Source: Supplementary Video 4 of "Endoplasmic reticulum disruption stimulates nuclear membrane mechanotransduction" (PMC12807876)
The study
The authors ask whether the endoplasmic reticulum (ER), whose membrane is continuous with the nuclear membrane, affects tension in the inner nuclear membrane. They built a genetically encoded sensor, ALPIN, and image it in cultured human U2OS cells under stress.

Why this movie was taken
To view the sensor and the ER in the same cell during hypo-osmotic treatment (medium diluted with water containing calcium, osmotic difference 270 mOsm). Left, green: eGFP-SEC61B, an ER membrane marker. Right, red: ALPIN1, one ARFGAP1 lipid-packing-sensor motif fused to mKate2 and three nuclear localization signals, designed to bind membrane with loosened lipid packing, such as stretched membrane. The panels appear to show the same field in the two channels. Confocal midplane slice, live; 16 frames, clock 00:00 to 15:00 (mm:ss), about 1 min apart. Scale bar 20 µm. The exact moment of dilution is not marked in the two frames seen; 00:00 is probably the baseline.

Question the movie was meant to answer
What happens to the distribution of the sensor and to the form of the ER during hypo-osmotic treatment, and how do the two relate in time?

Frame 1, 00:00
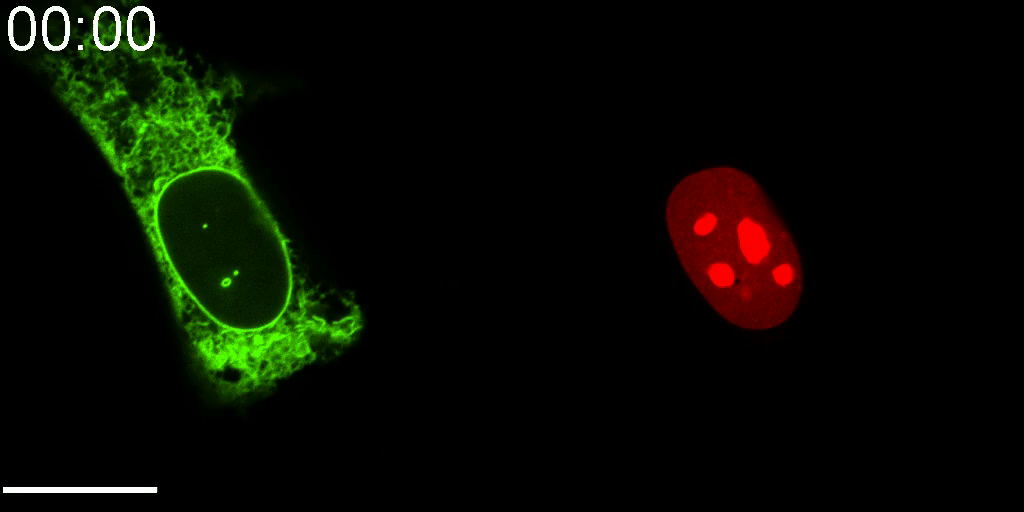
The nuclear envelope and the ER form one continuous membrane: the outer nuclear membrane runs into the ER, and the inner membrane joins the outer at nuclear pores. The ER could therefore supply lipid to a swelling nucleus, or limit that supply if its own form changes. Hypo-osmotic medium draws water into the cell and should swell the nucleus, first using up slack in the envelope and then stretching it. ALPIN1 is kept in the nucleus by its localization signals, so it can sample the inner membrane; its amphipathic motif should insert where lipid packing loosens.

At this probable baseline, the inner membrane gives no sign of strain. ALPIN1 is dissolved in the nucleoplasm and concentrated in four nucleoli, with no rim at the envelope. The nucleolar pool probably reflects the basic localization signals binding RNA-rich material rather than membrane. SEC61B shows a finely meshed, connected ER around a smooth oval envelope. The small ring and dots inside the nucleus are probably envelope invaginations cut across; the ring matches a hole in the ALPIN1 signal, as expected for a cytoplasm-filled channel, and ALPIN1 does not outline it either. Such folds may hold spare membrane. The test is whether ALPIN1 moves to the envelope before, with or after any change in the ER.

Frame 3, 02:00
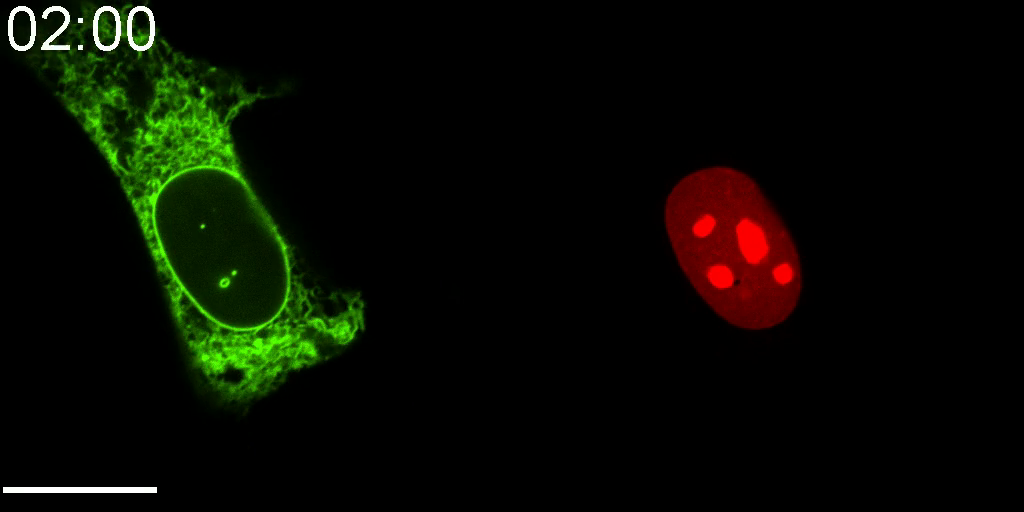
The cell still behaves as if unstressed. The inner membrane recruits no ALPIN1: the sensor stays in the nucleoplasm and the same four nucleoli, with no rim at the envelope. The nucleus keeps its oval outline and nearly the same cross-section, and the invagination ring and dots persist, so the envelope has not visibly spent this possible membrane reserve.

The ER stays a connected mesh but rearranges from minute to minute. Loops in the lower cell corner open and close, and strands reach further into a thin process on the opposite side of the nucleus. This is probably ordinary remodelling, in which tubules slide along microtubules, branch and fuse. Such reshuffling without ALPIN1 moving is a useful control: routine ER motion alone does not bring the sensor to the membrane.

Cultured cells usually begin to swell within a minute or two of strong dilution, so the water has probably not been added yet, or has only just arrived.

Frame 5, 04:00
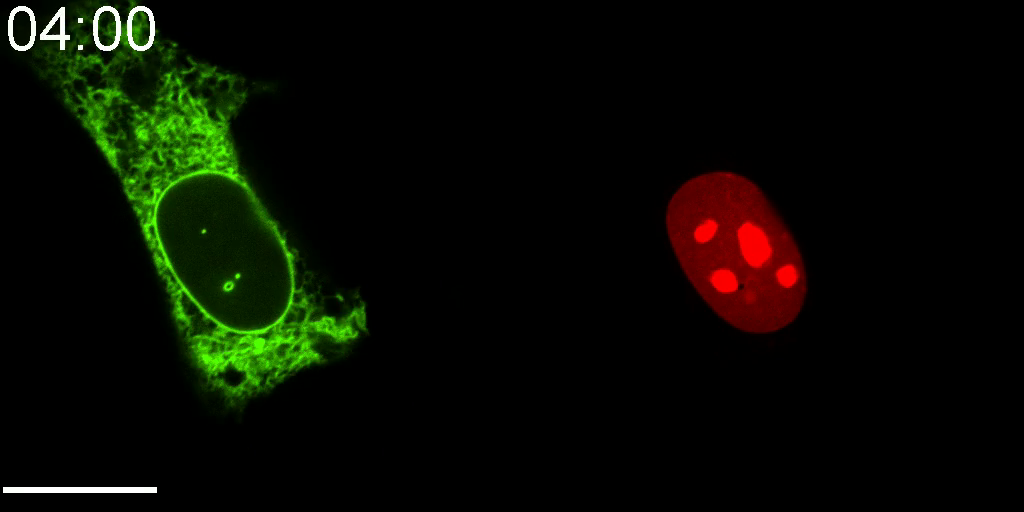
The nucleus still shows no sign of membrane strain. ALPIN1 stays in the nucleoplasm and the four nucleoli without building up at the envelope, and the nuclear outline neither enlarges nor rounds up. The nucleus shifts by about half a micrometre, carrying its nucleoli and invaginations together, so this is movement rather than swelling. The invagination ring stays open and free of sensor, so the possible membrane reserve is still unspent.

The ER keeps remodelling as a connected network. Its strand in the thin process, which had reached outward, withdraws or leaves the focal plane by 04:00, and rounder, more open loops appear at the base of that process. This is probably still tubule turnover, though slight loosening of the mesh as water enters would look similar. No tubules have broken into separate vesicles.

Four minutes without swelling favours a pre-dilution baseline, but does not prove it.

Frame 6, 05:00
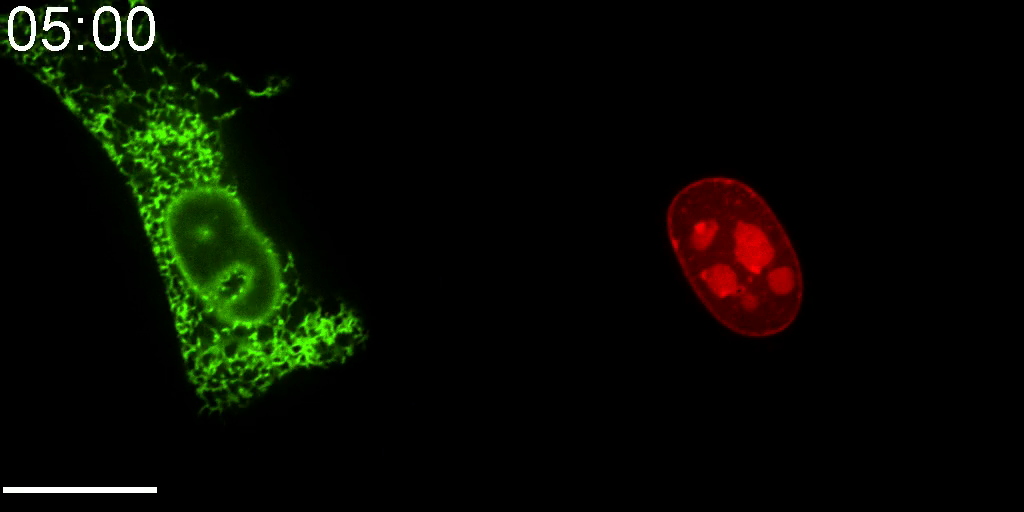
The hypo-osmotic challenge has probably arrived since 04:00, and the inner nuclear membrane and ER respond within the same minute. ALPIN1 now outlines the envelope as a thin rim with a few puncta, about 1.5 times as bright as the neighbouring nucleoplasm, while the nucleoplasm and nucleoli dim. The sensor has probably moved onto membrane whose lipid packing has loosened, as stretch would cause. The nucleoli also enlarge and lose their sharp edges, consistent with water entry and weaker ALPIN1 retention as ions are diluted.

Above the nucleus and in the thin process, the ER mesh breaks up into short, thick, curved pieces with wider gaps. These look like fragments, though one slice cannot prove that they are disconnected. Around the lower corner, thickened tubules still form a net with enlarged holes, so the breakdown starts unevenly.

The SEC61B slice seems to have shifted in focus, blurring the envelope, so its smaller nucleus and wide, ER-lined invagination are not evidence of shrinkage or unfolding. In the ALPIN1 slice, the nucleus has not enlarged, so any strain comes without visible midplane expansion. One-minute sampling cannot say which change came first.

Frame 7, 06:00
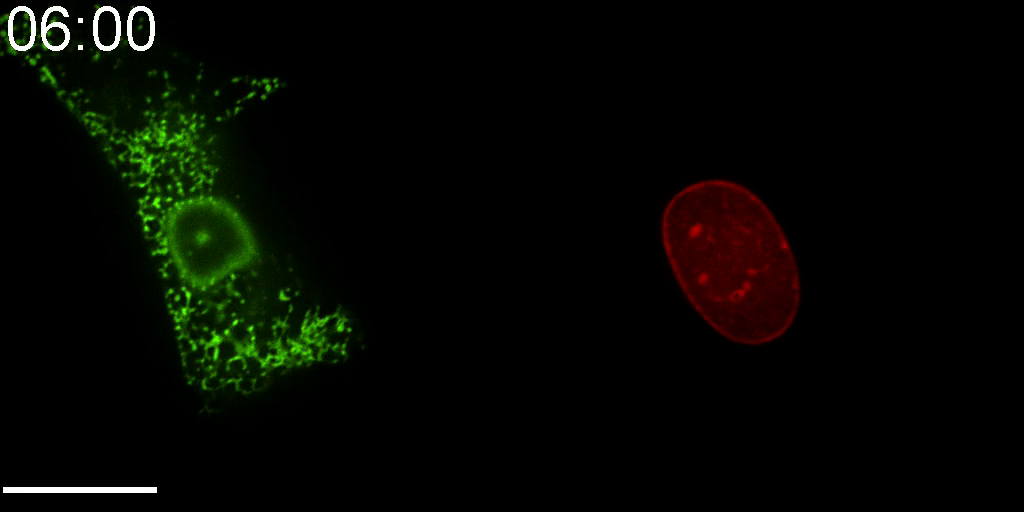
The hypo-osmotic response deepens in both compartments, and the nucleus begins to swell: its midplane section grows by about 6% in the ALPIN1 slice, mostly in width. ALPIN1 drains from the nucleoli almost completely, leaving an even, continuous rim about 1.8 times as bright as the neighbouring nucleoplasm. SEC61B dims in the same minute, so the overall loss of brightness does not by itself mean lost sensor. Dilution of ions and RNA-rich material probably loosens nucleolar retention. That frees sensor, but the rim formed while the nucleoli were still loaded, so their emptying alone does not explain it.

Inside the nucleus, ALPIN1 outlines a tiny ring with a dark centre, drawn out into an arc, where the invagination ring and its neighbouring dot lay at baseline. The sensor therefore probably binds folded membrane too, and that fold still exists. Other bright spots sit at nucleolar edges and could be remnants.

Above the nucleus and in the thin process, the ER becomes separate-looking dots, beads and small rings; the lower corner keeps short tubules and arcs. Swollen tubules pinching off would look like this. In cells placed in water, swollen ER units do stop exchanging luminal protein, reversibly [PMC6733880], which strengthens the case for fragmentation. SEC61B now catches only part of the nucleus, probably at another height, so its smaller outline is not shrinkage.

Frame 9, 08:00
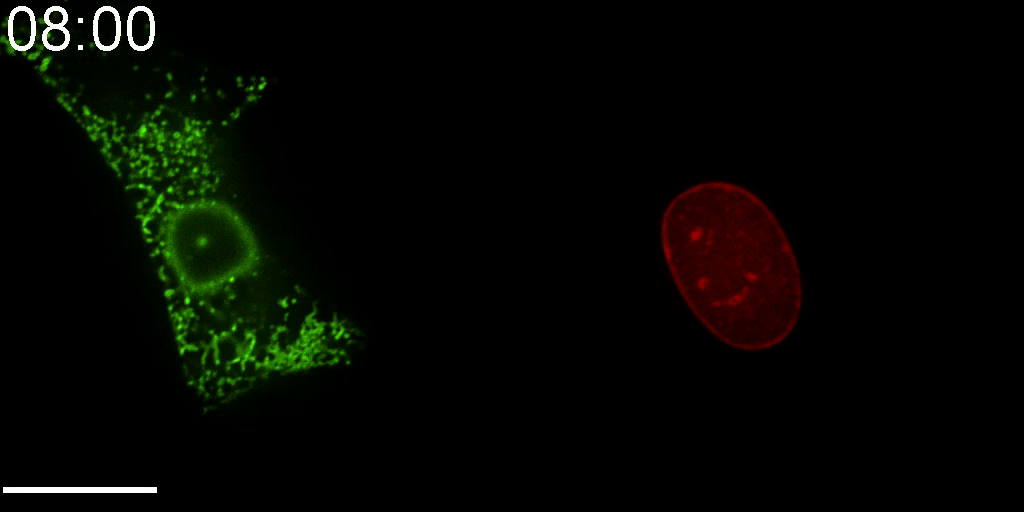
The cell has moved from a fast response to a slower, sustained one, with the nucleus now clearly swollen. Its midplane section stands about 12% above baseline, most of it gained by 07:00; it is about 9% wider but only 2% longer, so it becomes rounder. ALPIN1 keeps its continuous rim on the inner membrane with little sign of strengthening or release, so the loosened packing has probably lasted at least three minutes. Rim and expansion now coexist, as expected if the membrane is stretched.

The ER changes unevenly. Above the nucleus and in the thin process, SEC61B-bearing pieces become rounder, more separate beads, as expected if tubules swell into vesicles. Around the lower corner, short tubules lengthen and crowd into a dense patch between 07:00 and 08:00; pieces there may already be rejoining, or more ER is entering the slice. If the beads are truly cut off, less ER membrane can flow to the envelope, which could help sustain tension; the movie shows only that the two states coexist.

Inside the nucleus, ALPIN1's dark-centred ring and arc persist at the old invagination site, and a fine streak marks the place of the upper invagination dot. This supports sensor on folded membrane and shows that the folds have not fully opened. Three blunter spots lie at nucleolar edges and could be nucleolar remnants.

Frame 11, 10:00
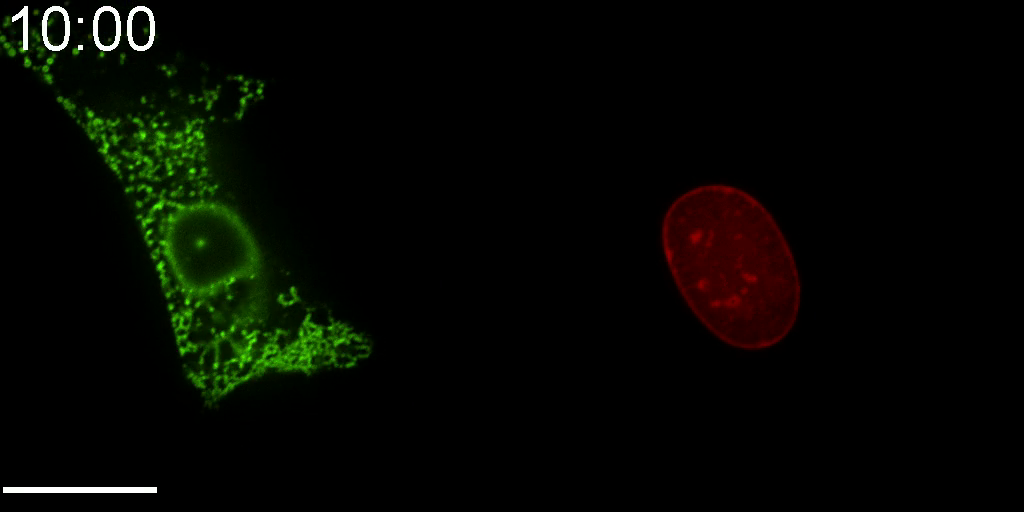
The cell is probably beginning to recover. In the lower corner, short tubules and loose ends join into a mesh of closed loops that fills the corner by 10:00. Beads in the thin process also line up into a looped strand. Tubules and vesicles are probably fusing again, a job that atlastins do in U2OS and other cells, where blocking them fragments the ER [PMC5021524], although pieces entering the slice could contribute. Above the nucleus the ER remains largely beaded, so recovery is patchy.

ALPIN1 still rims the whole inner membrane, but its contrast with the nucleoplasm slips from about 1.8-fold to 1.6-fold. The arc at the old invagination breaks into a ring and separate spots, yet the ring keeps its dark centre. The nucleus gives back about 4% of its midplane section, remaining some 7% above baseline. Ion export and water loss, as in regulatory volume decrease, could explain both trends; U2OS cells and their nuclei are known to lose volume again while still in water [PMC6733880]. A partly reconnected ER coexisting with the rim means reconnection has not yet abolished the loosened packing.

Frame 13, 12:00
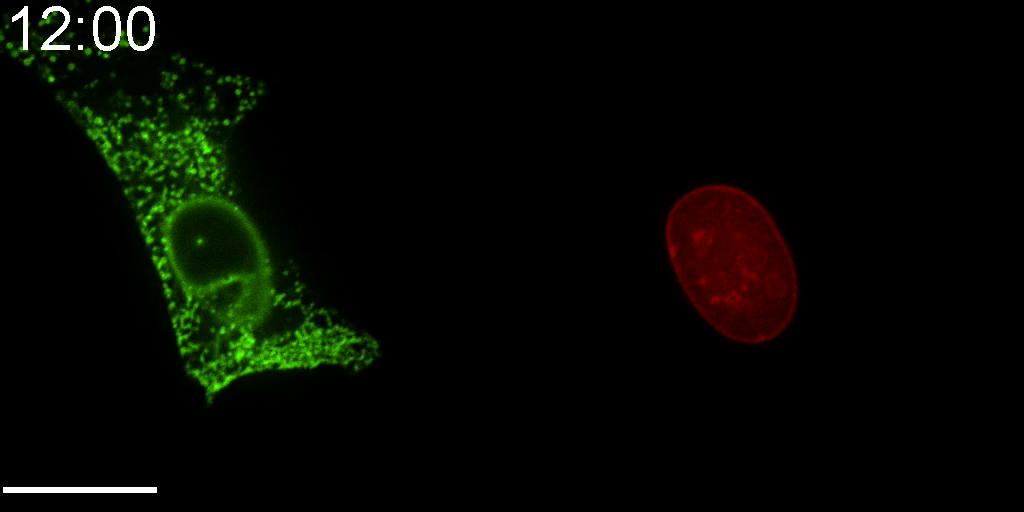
The ER does not sustain its recovery everywhere. In the thin process, the looped strand loosens by 11:00 and becomes separate round beads by 12:00. The small loop beside the nucleus likewise gives way to short pieces and dots. The lower corner's open loops close up into a dense, grainy mesh, whose connections one slice cannot resolve. The earlier reconnection in the thin process was therefore probably local and brief, or partly a change of focal height. Fusion and breakage may still be competing in diluted cytoplasm.

The nucleus returns to about its baseline size, its ALPIN1 outline shrinking by about 4% in length and width over two minutes. This continues the steady fall since 08:00, and the rim stays crisp, so water loss is likely; SEC61B's larger outline and clearer infolding probably reflect another slice height. The cell margin beside the lower corner also becomes more concave, as it would if the cell were drawing in.

ALPIN1 keeps a continuous rim, but its contrast falls further, to about 1.5-fold, mainly because the nucleoplasm brightens. Faint round patches reappear at former nucleolar sites, so nucleolar retention may be starting to return. Some loosened packing probably outlasts the swelling, alongside an ER that is still largely fragmented.

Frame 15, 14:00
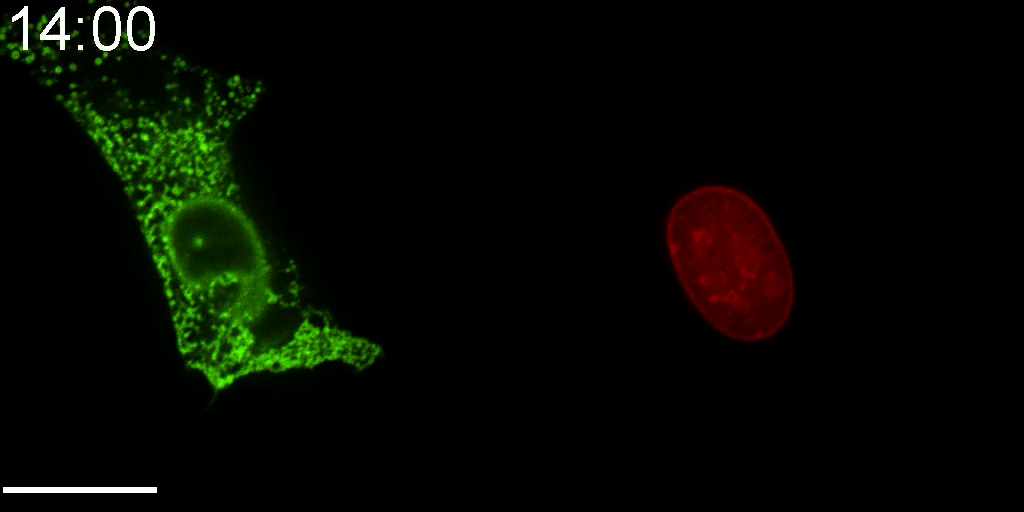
The cell again rebuilds part of its ER, and the inner membrane continues to lose its ALPIN1 enrichment. By 14:00, tubules in the lower corner form a clearer mesh of small closed loops, and dots beside the nucleus join into a branched strand. This second episode favours real, repeated fusion there, although the SEC61B slice also shifts. In the thin process, separate beads and hollow rings persist, so those vesicles probably remain cut off from the network.

ALPIN1 still rims the envelope, but the rim is now only about 1.3 times as bright as the nucleoplasm, down from 1.5 at 12:00. The rim itself does not dim; the nucleoplasm brightens. Part of that is probably sensor concentrated in a shrinking nucleus, but a membrane with unchanged affinity should then brighten too, so its lipid packing is probably tightening. Former nucleoli stand out again as pale round patches, far weaker than at baseline, so some sensor is returning to them.

The nuclear section loses another 6% and is now about 7% below baseline, which fits further water loss and falling membrane tension. A blurred SEC61B envelope, with ER crossing the infolding, keeps a change of slice height possible. Partial ER reconnection and partial sensor release now coincide, without showing that one causes the other.

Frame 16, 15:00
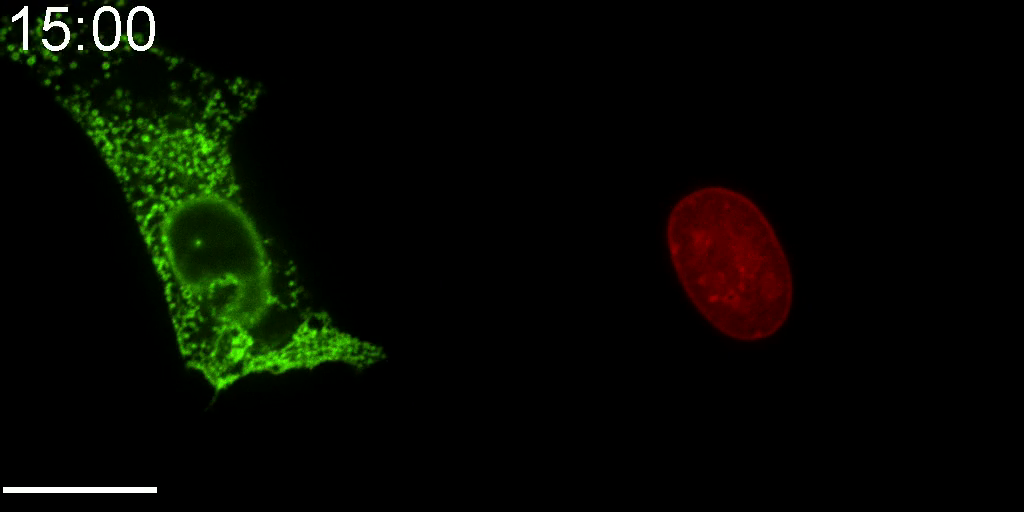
The cell ends the movie in a mixed state of slow, incomplete recovery. ALPIN1 still rims the inner membrane, but the rim is now only about 1.2 times as bright as the nucleoplasm. The sensor release seen at 14:00 therefore continues. The former nucleoli brighten a little further, a partial refilling that stays far below baseline. The nuclear section shrinks by another 3-4%, to about 10% below baseline, as continued water loss would produce. The dark-centred ALPIN1 ring still marks the old invagination.

The ER remains mostly beads and small rings above the nucleus. The branched strand beside the nucleus keeps its hooked shape but turns more beaded, so that reconnection is unstable or changes with focus. The lower corner keeps its mesh of small loops, and beads at the upper corner lie in short chains, perhaps touching or starting to fuse.

Over the whole movie, ER breakdown and ALPIN1 recruitment appear in the same minute and coexist for ten. The nuclear section first swells by about 12%, then shrinks below baseline, and the rim weakens with it without disappearing. This fits stretch relieved as volume falls, perhaps prolonged by a fragmented ER supplying less membrane. Osmotic stress could also drive both changes independently; testing cause would require fragmenting or preserving the ER separately.

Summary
The ER and nuclear envelope share one continuous membrane, so ER form could affect how much lipid reaches a strained nucleus. From 00:00 to 04:00 the ER remodels as a connected mesh, while ALPIN1 stays in the nucleoplasm and four nucleoli. Between 04:00 and 05:00, probably just after dilution, much of the ER breaks into short pieces and ALPIN1 forms a rim at the envelope, consistent with loosened inner-membrane packing. By 06:00 the nucleoli have lost most of their sensor, and ALPIN1 also marks the old envelope invagination. The nuclear midplane section then swells, peaking about 12% above baseline at 07:00-08:00, mostly in width. By 08:00 much of the ER is beads and small rings, probably swollen vesicles, while the lower corner already regains tubules. From 10:00 to 15:00 the ER partly and reversibly reconnects, mainly in that corner. The nucleus shrinks steadily, reaching baseline size at 12:00 and about 10% less section at 15:00, as in regulatory volume decrease. Over the same minutes the rim's contrast with the nucleoplasm falls from about 1.8-fold to 1.2-fold, and the nucleoli faintly refill.

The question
The movie answers this partly. It clearly shows ALPIN1 moving from nucleoplasm and nucleoli to the envelope, and the ER changing from mesh to separate-looking pieces: compare 04:00 with 05:00, then 06:00 and 08:00. Both changes begin within one sampling interval, so their order is unknown. They coexist to 15:00. The rim weakens as the nucleus shrinks, while ER repair is patchy, so the sensor's decline follows nuclear size more closely than ER form. Membrane tension is inferred from the sensor, and true ER disconnection is not proven by one slice. The nuclear outlines differ between channels after 05:00, probably because slice heights differ. One cell cannot show whether ER fragmentation causes the membrane change.

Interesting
1. Nucleoli lose nearly all their ALPIN1 enrichment within two minutes, then regain a little from about 12:00 as the nucleus shrinks. Dilution may weaken binding of its basic localization signals to RNA, and water loss may restore it; the loss and faint return are visible, the cause is a guess. Imaging the same fusion without the lipid-packing motif would test this, and also whether altered charge interactions contribute to the rim.

2. The rim appears at 05:00 before the midplane section has visibly grown, and a weak rim remains after it has fallen below baseline. The nucleus may first grow taller, or ER breakdown may loosen packing or block its relief. Confidence is moderate for the timing, low for nuclear shape. Fast 3D imaging with an independent tension or lipid-packing probe would separate these.

3. ER in the lower corner regains a mesh while ER above the nucleus stays beaded. Local differences in microtubules, ER sheets or fusion proteins such as atlastins could explain this; blocking atlastins in U2OS cells fragments the ER [PMC5021524]. Confidence is moderate, given the focus shifts. Photobleaching an ER lumen marker in each region would test connectivity, as it has shown reversible ER discontinuity in water-swollen cells [PMC6733880]; atlastin depletion would test the need for fusion.

